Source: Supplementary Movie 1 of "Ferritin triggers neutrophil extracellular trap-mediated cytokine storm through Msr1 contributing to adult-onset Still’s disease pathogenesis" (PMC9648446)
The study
The authors inject ferritin, an iron storage protein, into the abdomen of mice and study inflammation in blood and liver. They ask whether neutrophils, and the extracellular traps (webs of DNA and proteins) that neutrophils can release, are involved.

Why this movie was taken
It is the control for a companion movie of liver 6 h after ferritin injection. The exposed liver of a living, anaesthetised control mouse (no ferritin; probably wild-type FVB/n, PBS-injected) is filmed with a confocal microscope and 20x objective. Labels were given intravenously: PE anti-Ly6G antibody (red) marks neutrophils, Sytox Green (green) marks extracellular DNA, and Alexa Fluor 647 anti-neutrophil elastase antibody (magenta) marks a protein of extracellular traps. Single merged panel. One frame every 20 s; the printed clock runs from 00:00 to 30:00, read as min:s (the methods say 20 min videos, but 91 frames at 20 s fit 30 min). Scale bar 50 µm.

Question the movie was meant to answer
In the liver of a control mouse, how many neutrophils are seen, what do they do over time, and how much extracellular DNA and elastase signal is there?

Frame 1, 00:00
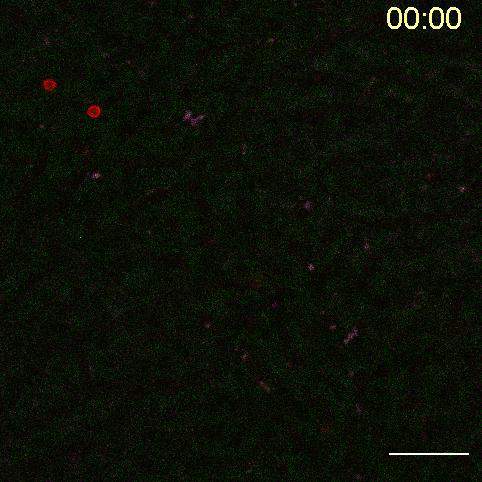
The liver is a blood filter: plates of hepatocytes are separated by sinusoids, capillaries barely wider than a leukocyte, lined by fenestrated endothelium and patrolled by resident Kupffer cells. Neutrophils, made in bone marrow, normally pass through or pause briefly in these channels; healthy mouse livers hold very few of them, whereas infection brings adhesion, crawling and traps, in which DNA, histones and elastase line the sinusoid walls together (PMC4389265). This control asks how much of that occurs without ferritin.

At the start the tissue looks quiet. Only two clear Ly6G-positive neutrophils occupy a field about 300 µm across, some 33 µm apart. Each is compact, roughly 8 µm wide and nearly round, with Ly6G strongest at the rim, as expected for an antibody bound to the surface of an intact cell. Neither is clearly elongated, although one frame cannot show whether they are arrested or crawling. The hepatocytes and sinusoid walls are unlabelled, so the neutrophils are probably, but not visibly, inside vessels.

Sytox Green gives only diffuse, noise-like background, with no strands or sheets of extracellular DNA. A scatter of small patches away from both neutrophils shines in the elastase channel, but the same spots also rise above background in the Sytox channel. Such broad emission suggests autofluorescence, perhaps from pigment granules in Kupffer cells or hepatocytes, at least as well as bound anti-elastase. They are poor candidates for traps.

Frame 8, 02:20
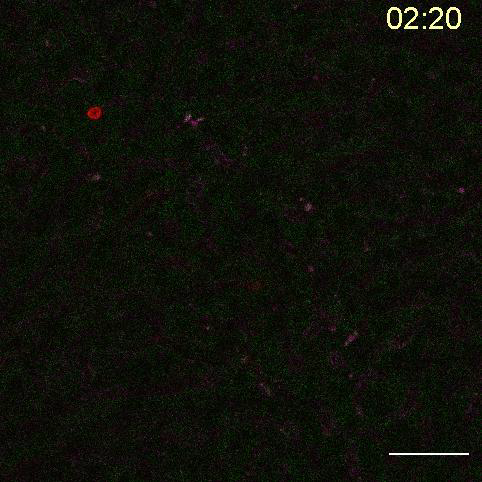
One of the two neutrophils has left, probably because a brief pause in a sinusoid ended and blood flow carried it away. Both cells held their places for at least 80 s, moving only slightly along with the tissue, so they were arrested rather than crawling. Between 01:20 and 01:40 the outer one vanished. Neutrophils usually crawl about 10 µm/min, too slow to leave the field in 20 s, whereas released into flow a cell could do so easily. A move out of the focal plane is possible, although its neighbour and the fixed patches stayed visible. Lysis is unlikely: it left no Ly6G-positive fragments and no new Sytox signal.

The remaining neutrophil stays round and in place, so its adhesion or physical lodging persists. A faint, blurred Ly6G smudge mid-field also keeps its position, and is probably another neutrophil mostly out of focus.

Anti-elastase signal now also follows branching bands resembling sinusoids. These bands were almost absent at 00:20, stepped up abruptly across the whole field at 00:40 and have strengthened slowly since. The companion film of a ferritin liver shows the same step at the same clock time. Arrival of freshly injected antibody in the sinusoids would explain this best; elastase release by neutrophils would not start everywhere at once. The bright patches were there before the step, which makes autofluorescence their likelier source. No strands or sheets of extracellular DNA appear.

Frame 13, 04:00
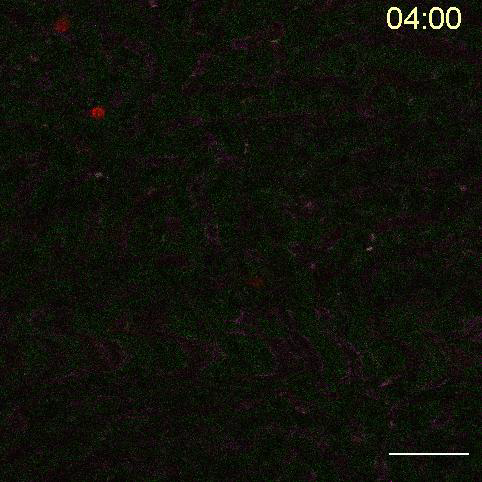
Neutrophil traffic through this uninflamed liver continues: another Ly6G-positive cell appeared between 03:20 and 03:40, about 60 µm from the resident one, and was still there 20 s later. The bright fixed patches had not changed when it appeared, so blood flow probably delivered it and it paused in a sinusoid. Its dim, blurred outline places it partly out of focus, so entry from another depth remains possible.

The first neutrophil has stayed arrested and round for the full 4 min, with no sign of polarizing to crawl. At 04:00 its Ly6G rim gives way to a filled disc, while a bright patch disappears and the sinusoid-like bands look wavy. Tissue motion, probably breathing, would explain all three, rather than any cell response.

The faint mid-field cell also keeps its place. Sytox Green still shows no strands or sheets of extracellular DNA beside any of them.

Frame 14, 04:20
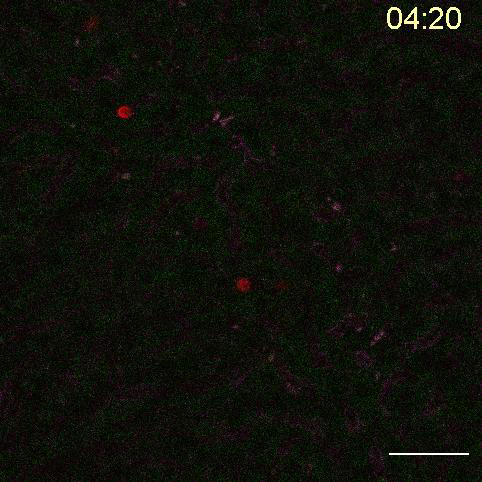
Another neutrophil has probably arrived by blood flow and stopped in a sinusoid. At 04:20 a compact, round Ly6G-positive cell sits about 24 µm from the faint mid-field one, where nothing was visible 20 s earlier. It is not the faint cell coming into focus, because that spot is still beside it. A focal shift could instead have revealed a cell already lodged there, since the depth does seem to have changed: a bright patch lost at 04:00 is back.

The older neutrophils did not crawl. All three moved about 17 µm in the same direction, as did the fixed patches, so the liver itself shifted; their spacing hardly changed. The resident cell stays round and adherent or lodged, while the cell near the field edge looks dimmer and smeared, probably from motion and defocus.

Four neutrophils are now visible, but Sytox Green still shows no strands or sheets of extracellular DNA, and the returning patches lie away from them. Their pausing here shows no sign of trap release.

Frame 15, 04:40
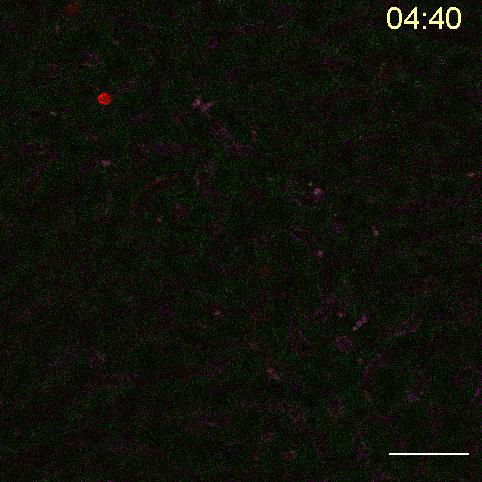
The newest neutrophil has gone after less than 40 s, probably swept back into the blood after a very brief pause in a sinusoid. It was absent at 04:00, round and compact at 04:20, and is now missing, while the faint neutrophil 24 µm away remains. Crawling would be too slow to take it out of the field in 20 s. A change in depth remains possible, because a sinusoid-like band near its former position has also faded, although the resident neutrophil and the main bright patches stay visible.

The three remaining neutrophils did not migrate: they and the patches moved together by about 15 µm, so the liver shifted again. The resident cell is still round, with an intact Ly6G outline, so it remains adherent or lodged. The blurred cell nearest the field edge now lies only about 5 µm inside it.

The departed cell left no Ly6G-positive fragments or new Sytox signal, so nothing suggests that it lysed or released a trap.

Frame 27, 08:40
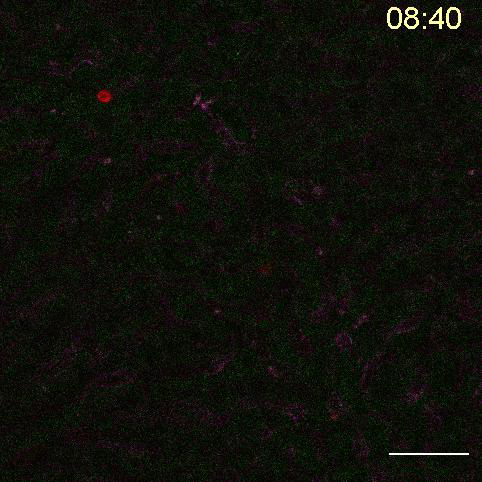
The resident neutrophil has now stayed arrested for more than eight and a half minutes, so its adhesion or physical lodging is far more stable than the brief pauses seen earlier. It remains round and, since the liver settled at 05:00, has moved less than 2 µm, together with the nearby patches: no crawling, no polarization. The faint mid-field cell also held its place.

The neutrophil near the field edge was gone by 05:00, only 20 s after it was last seen, although the tissue had stopped shifting. Crawling at the usual pace would hardly carry a whole cell over the edge in that time, so release into flow is likelier; loss of focus is possible, since the cell was already blurred. A very dim Ly6G spot far from the others is just emerging from the noise at 08:40. It has strengthened gradually since about 08:00 instead of appearing in one step, which fits something fixed drifting into focus better than a cell arriving by blood.

Anti-elastase now outlines more sinusoid-like bands, including a thin arc about 23 µm from the resident cell. The bands have brightened steadily through these four minutes, as expected if circulating antibody keeps accumulating along vessel walls, though focal drift may contribute. Sytox Green still shows no strands or sheets of extracellular DNA, so traps remain unsupported.

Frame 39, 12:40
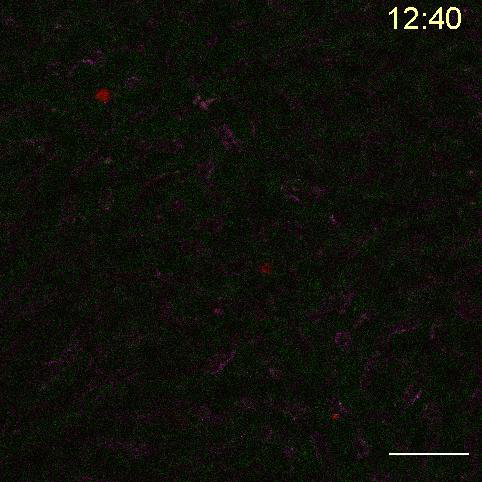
Neutrophil traffic has gone quiet: no arrival or departure shows in any frame of these four minutes, so any pause must have been shorter than about 20 s. The resident neutrophil has now been arrested for over 12 min and moved only about 1 µm, so it is neither crawling nor probing along its sinusoid. The mid-field cell also held its place.

The resident cell's Ly6G rim gradually became a filled disc, while the mid-field cell brightened by roughly 40%. A slow depth drift, toward the cap of one cell and into the body of the other, probably explains both, since some elastase-labelled bands also faded while others sharpened. Antibody internalization is possible, but would not explain those distant changes.

The dim Ly6G spot first noted at 08:40 has stayed put and brightened gradually over the same minutes, so it was probably already lodged and has come into focus. At only about 4 µm, it may be the edge of a neutrophil or, less likely, Ly6G-labelled material held by a Kupffer cell. Faint elastase signal lies beside it, but Sytox Green shows no matching extracellular DNA, so a trap is not supported.

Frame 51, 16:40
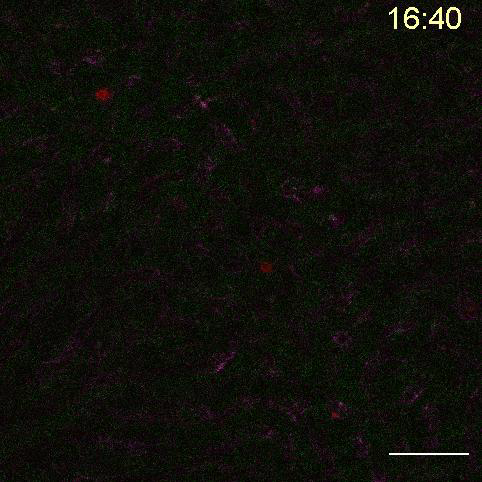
Neutrophils still pass through this liver, and two more stopped briefly. At 13:40 a round, bright Ly6G-positive cell sat about 42 µm from the resident one; it was absent 20 s before and 20 s after, so it stayed less than 40 s. At 15:20 and 15:40 another sat about 95 µm from the resident cell, absent at 15:00 and gone by 16:00, so it stayed less than 60 s and did not move between the two frames. Blood flow probably delivered both and carried them off. A focal change is unlikely, since the resident neutrophil and neighbouring bands and patches looked much the same throughout.

Both visitors lay on or beside elastase-labelled bands, which fits the idea that such bands mark sinusoids. The bands were there before the cells came and remained after they left, so these cells were not their source.

The resident neutrophil has now been arrested for over 16 min, still round and unpolarized. It, the mid-field cell and the small Ly6G spot shifted together by only about 1 µm, which is tissue drift. Its softer edge suggests further depth drift rather than disintegration, and Sytox Green shows no DNA around it. Long lodging and brief stops therefore coexist here without visible trap release.

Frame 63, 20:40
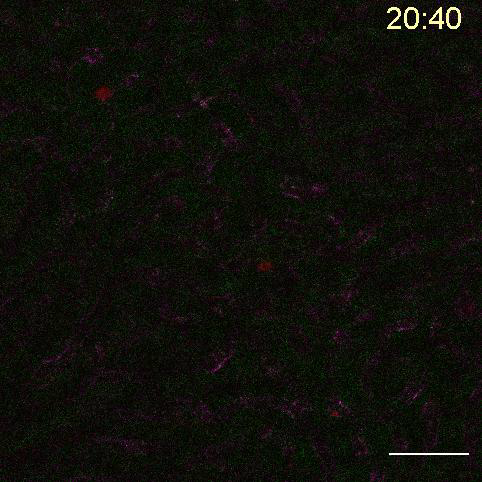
Little changed: the resident and mid-field neutrophils remain in place, moving about 1 µm together with the tissue. The resident cell has now been arrested for over 20 min, still round and without a leading edge. Its Ly6G signal is dimmer and flatter, most of the drop coming around 17:00, whereas the mid-field cell has kept its brightness. Bleaching should have dimmed both, so a depth drift that affects the two cells differently is the better explanation. Damage is unlikely: Sytox Green cannot cross an intact membrane, and no stained nucleus has appeared, so both cells are probably still alive.

No visitor shows in any frame, so any stop lasted less than about 20 s.

The small Ly6G spot has now been fixed for 12 min at about 4 µm, with elastase signal still beside it. That makes neutrophil material held by a Kupffer cell somewhat more plausible, though a partly out-of-focus neutrophil remains possible. Elsewhere, an elastase-labelled ring about 10 µm wide closes and reopens repeatedly, as a sinusoid cut across at changing depth might, so it shows no progressive elastase release. Extracellular DNA remains absent.

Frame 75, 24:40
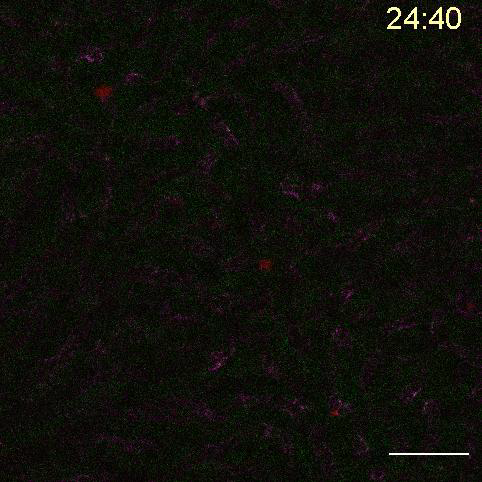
One faint neutrophil probably paused near the field edge. From 22:40 to 23:40 a blurred Ly6G-positive patch, about cell-sized or a little larger, lay about 74 µm from the resident cell; it was absent at 22:20 and gone by 24:00, so it stayed between 60 and 100 s. It appeared in one step while the other cells kept their brightness, so delivery by blood into a slightly deeper or shallower sinusoid is likelier than a general focal change, but it was too dim to be certain.

The resident neutrophil has been lodged for over 24 min and is still roughly round, shifting less than 1 µm with the tissue. Its outline looks flattened on one side with a short taper at 24:40, but it had varied as much in earlier frames, and the flat edge follows a compression boundary in the image, so this is not evidence of polarization. The mid-field cell and the small Ly6G spot also hold their places.

Nearby elastase patches change outline but stay put. Sytox Green shows no stained nucleus or extracellular strands, so neither the passing cell nor the lodged ones show visible lysis or trap release.

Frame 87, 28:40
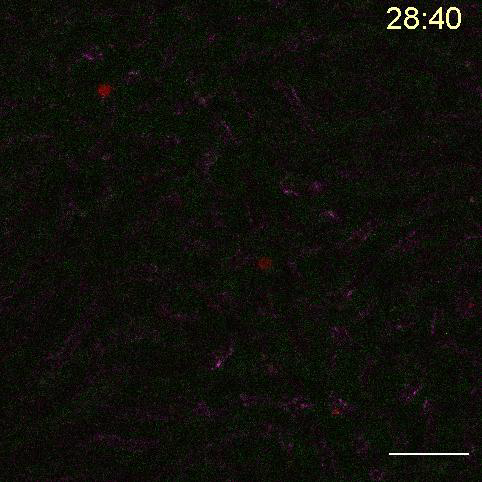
Two neutrophils made brief stops, so passing traffic continues beside the long-lodged cells. From 26:00 to 27:00 a slightly elongated Ly6G-positive cell sat about 14 µm from the resident one, almost touching it, beside an elastase patch that was there before and after. It was absent at 25:40 and gone by 27:20, so it held still for at least 60 s. Blood flow probably delivered it into the same sinusoid, where the resident cell may have partly blocked its way. Contact or attraction between them is possible, but no cluster grew. A second, rounder cell, about 55 µm from the small Ly6G spot, was seen only at 27:20, so it stayed less than 40 s. It appeared in the very frame in which the first was gone, about 215 µm away; it could be the same cell carried along by blood, but nothing here identifies it.

The resident neutrophil, now lodged for over 28 min, is still round. Its Ly6G signal has partly recovered, favouring depth drift over bleaching for the earlier dimming. Neither visitor left Sytox-positive DNA or new elastase signal.

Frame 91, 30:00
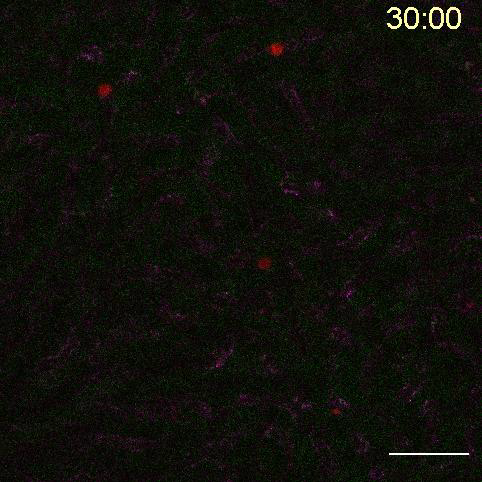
The movie closes with another neutrophil stopping in the liver. A round, intact Ly6G-positive cell about 8 µm wide appears at 30:00, some 110 µm from the resident one, where none was visible at 29:40. The other cells kept their positions and similar brightness, so delivery by blood is likelier than a focal change. It sits at the end of a faint elastase-labelled band that was there before it arrived, probably a sinusoid wall. How long it stays is unknown.

The resident neutrophil has been lodged for 30 min without crawling. The mid-field cell and small Ly6G spot also stayed, as did a dim Ly6G speck near the field edge.

This control liver therefore holds a few neutrophils at a time, either long lodged or briefly stopped. Elastase signal stays weak and lies along sinusoid-like bands more than at neutrophils, with no visible extracellular DNA. That argues against substantial trap release here, although one optical plane could miss small or deeper deposits.

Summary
Blood filters through liver sinusoids, capillaries so narrow that circulating neutrophils can stick or lodge in them. In this uninflamed liver a few did so, in two ways. One resident neutrophil stayed from 00:00 to 30:00, round and without crawling; its Ly6G rim became a dimmer disc and partly recovered, probably through slow depth drift. A mid-field cell also held its place from the start, first partly out of focus and then brighter.

Other neutrophils came and went, probably carried by blood flow. One left by 01:40, another was present from 03:40 to 04:40, and brief visitors stopped at 04:20, 13:40, 15:20–15:40, 26:00–27:00 and 27:20, with a faint probable one at 22:40–23:40. A new cell appeared at 30:00. Large shifts around 04:00–04:40 were tissue motion. Anti-elastase labelling of sinusoid-like bands switched on between 00:20 and 00:40, then rose ever more slowly to the end, staying weak. Sytox Green showed no extracellular DNA structures.

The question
Usually two to four neutrophils, including faint ones, were visible at once in a field about 300 µm across, plus a small, uncertain Ly6G spot from about 08:40. They either lodged for many minutes or stopped for less than 100 s; none clearly crawled or gathered in a cluster. Sytox Green stayed near background, while elastase signal was faint, mostly along sinusoid-like bands and not centred on neutrophils. In the companion film of a ferritin liver, the same criteria pick out roughly 25 neutrophils per frame, against two here (the faintest cells escape this count), and bright Sytox signal reaching about 4% of the field, against none here. The dye therefore worked in that animal, but weak Sytox delivery in this one cannot be excluded. The contrast is clear for these two fields, but each film shows one animal, one drifting plane and possibly its own display scaling; replicates are needed.

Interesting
First, stops ranged from under 40 s to at least 30 min. Lodging cells might be held by adhesion and brief visitors by narrow channels. In inflamed liver, neutrophils adhere in sinusoids without rolling, partly through CD44 and hyaluronan (PMC4330908). The difference in duration is fairly certain, its cause is not. Labelling plasma and endothelium, imaging faster in depth, and blocking integrins or CD44 would test this; anti-Ly6G itself might alter behaviour.

Second, anti-elastase bands appeared abruptly at 00:40, at the same clock time as in the ferritin film, so the antibody was probably just arriving. Antibody spreading, Fc-receptor uptake by endothelium or Kupffer cells, or soluble elastase on vessel walls could explain the later rise. Several bright patches came before the step and also shone in the Sytox channel, so they are probably autofluorescent. I am fairly confident of the timing, less of the cause. An isotype control, unlabelled liver, Fc block and elastase-deficient mice would separate these.

Third, a roughly 4 µm Ly6G spot stayed beside elastase signal until 30:00, having emerged gradually from about 08:40 as depth drifted. It could be neutrophil material held by a Kupffer cell, or the edge of a lodged neutrophil. Confidence is low; F4/80 labelling and z-stacks would decide.

